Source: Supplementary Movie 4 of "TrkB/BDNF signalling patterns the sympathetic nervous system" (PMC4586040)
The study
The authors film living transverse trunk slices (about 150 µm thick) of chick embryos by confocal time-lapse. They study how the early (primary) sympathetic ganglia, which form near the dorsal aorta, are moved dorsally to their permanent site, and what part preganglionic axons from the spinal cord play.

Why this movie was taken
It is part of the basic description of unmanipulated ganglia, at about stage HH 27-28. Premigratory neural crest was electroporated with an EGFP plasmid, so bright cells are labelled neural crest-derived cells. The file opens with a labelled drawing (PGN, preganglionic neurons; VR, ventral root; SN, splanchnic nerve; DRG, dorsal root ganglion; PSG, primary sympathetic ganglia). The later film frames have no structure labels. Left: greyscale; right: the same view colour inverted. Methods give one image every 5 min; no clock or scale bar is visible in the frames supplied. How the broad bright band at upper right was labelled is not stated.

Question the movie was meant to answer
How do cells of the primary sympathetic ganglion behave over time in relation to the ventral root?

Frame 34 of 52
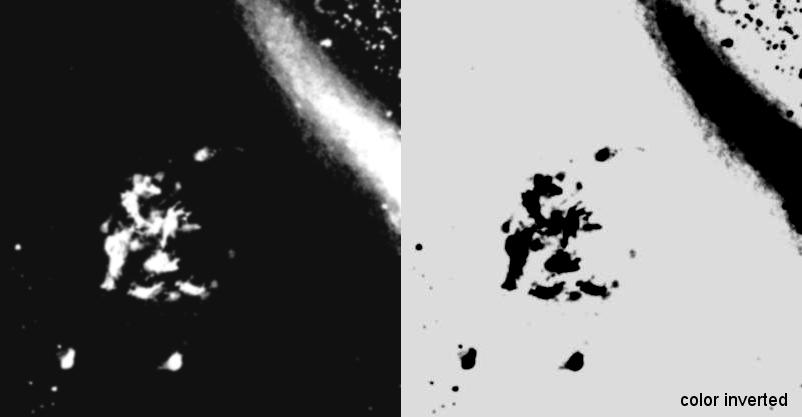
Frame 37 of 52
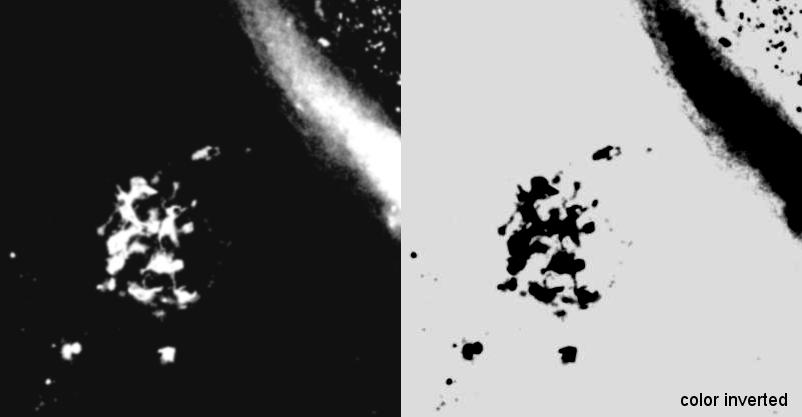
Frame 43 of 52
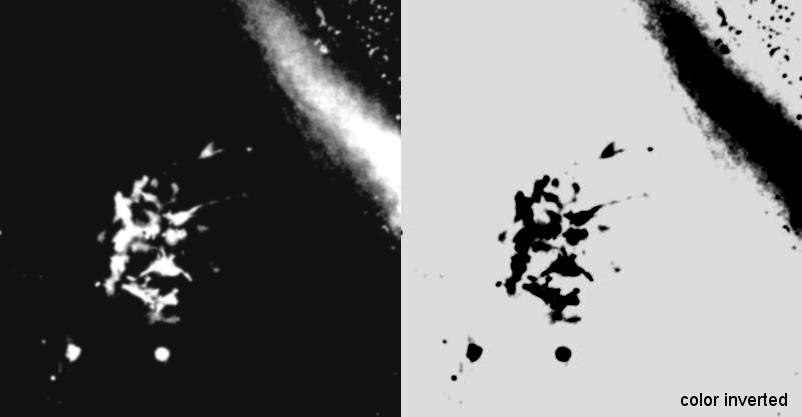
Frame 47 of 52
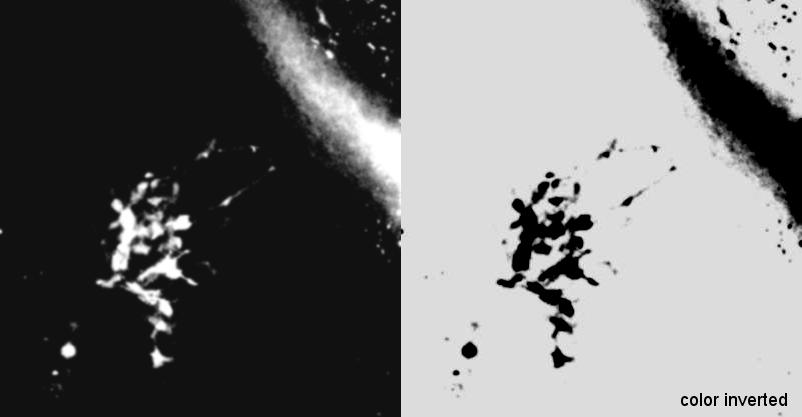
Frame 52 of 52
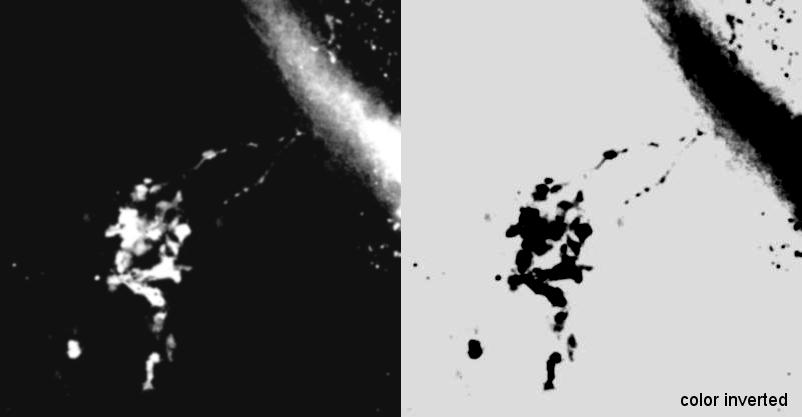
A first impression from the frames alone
Processes from two separate ganglion cells point to the same small spot on the root. Seen: the strand from the root-facing flank and the beaded line from the root-side cell start at different places, yet run toward one bright spot at the root's edge, which brightens in the last images. Only the lower path can be followed nearly continuously; the upper has a gap. The authors' caption predicts long protrusions to the root, so arrival is not new; convergence on one point is what the background does not explain. Inference: a local cue, a shared fibre or matrix track, an axon exit point, or one process following another. With two paths, chance is possible.

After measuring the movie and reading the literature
Two ganglion cell processes meet at nerve root
In one film of a chick embryo slice, a thin process from a sympathetic ganglion turns and reaches the edge of a nerve root, and a second cell's broken line of beads points to about the same place, as the authors' own coloured figure already shows.

Limits first: the movie has no depth, no marker of the nerve exit and one pair of processes, so neither contact between the two nor any cause can be tested. Of the two processes, one is followed to the spot.

As young sympathetic ganglia start back towards the spinal nerve, their cells send long thin processes to the ventral root. The lower one here is clear. From frame 44 to 50 its tip leaves the ganglion's flank, turns and reaches the root edge. The bright spot is this arriving tip: signal there fell to 33 by frame 49 and then rose to 94, 179 and 178. It is not a landmark that waited for both.

The turn looks striking, since the earlier straight course would have struck the root 53 pixels further along. But the new heading, 48-63 degrees, is close to the 40 degrees that leads straight to the root, and a direct path would land 14 pixels from the spot. No special cue is needed for most of it.

The upper process is not seen to arrive. Its bright end stays 42-50 pixels short from frame 41 to 52. A bead appears beyond it at frames 50-52, and the remaining gap is no longer than one hidden in the same process earlier. In all ten frames 40-49 its visible part aims 26-42 pixels away from the spot; only in the last three does it swing towards it. So "both point to one spot" holds for the end of the film only, and movement of the cell body may add to the swing.

I had thought that the lower process might follow the upper one. The tests went against this: the lower tip crosses the upper line and passes 13 pixels beyond, and the faint specks ahead of the upper process are no commoner than speckle near the root. The reverse order, the upper shifting after the lower has arrived, fits the last three frames but is weak. Chance meetings this close occur in 5-16% of simulated pairs.

The paper's Fig. 2e is this movie and paints both processes in a V that meets beside the root, bridging the gap; Fig. 2f leaves the gap. The parts of the text that I read give length and direction only. No other movie of five opened shows two processes landing together; Movie 5 shows a strand joining a trunk with a single attachment. The best reading is ordinary assembly of the splanchnic branch, already drawn by the authors.

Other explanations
1. Chance in projection, about 15%. With root-directed scatter of 14-45 degrees, two landings fall within 6 px in 5-9% of draws and within 10 px in 8-16%. Two paths, chosen afterwards.
2. Lower process follows the upper one, about 8%. FOR: at f48 the lower tip is 0 px from the fitted upper axis. AGAINST: it crosses that axis and goes 5 px (f49) and 13 px (f50) beyond; the turn began at f45, 31 px before meeting it; its heading is explained by the root normal. The faint earlier specks that I first took as support fail a control: the strip of root edge containing them has specks in 3 of 20 frames, against 1 of 20 in the strips just above and 8-13 of 20 just below, so they are not distinct from root-edge speckle.
3. Upper process shifts towards the lower one's landing, about 10%. FOR: its visible segment swings to the spot only in f50-52, after the lower tip arrived, with a new bead at (281,139). AGAINST: 3 frames, a gap, and soma movement that may make the swing.
4. Upper process never arrives and the bead belongs to the lower one, about 7%. FOR: bright end static for 12 frames. AGAINST: bead is off the lower shaft in f51-52.
5. Display or repeated-frame artefact: unlikely; movement is coherent over unrepeated frames and empty control boxes hold no pixel above 19.

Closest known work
PMC4586040 (source, opened) is the nearest: same two processes painted as meeting in Fig. 2e, root-directed protrusions reported, preganglionic growth cones said to glide along ganglion protrusions. Left as new: only an order of events in one pair (lower arrives first, upper segment swings afterwards), which is not established. 
PMC11329663 (opened, passages only): mouse, fixed; motor axons form the white ramus and carry Schwann cell precursors. Same anatomy, no landing of ganglion processes. 
PMC7404203 (axon-axon signalling review) and PMC13753874 (pioneer axons, inner ear): search abstracts only, not opened. Six searches found nothing on landing points of ganglion processes.

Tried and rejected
Bright spot as a waiting target: rejected. Drift making the turn: rejected, ganglion shift below 1 px per frame, tip up to about 20 px. Faint specks as an early upper extension: withdrawn after the strip control; they had come from an uncontrolled speck list that replaced a truncated one. Lower-follows-upper: lowered from 25% to 8% after the axis test. Continuity of the upper process: undecidable. Landing statistics: too weak with two paths.

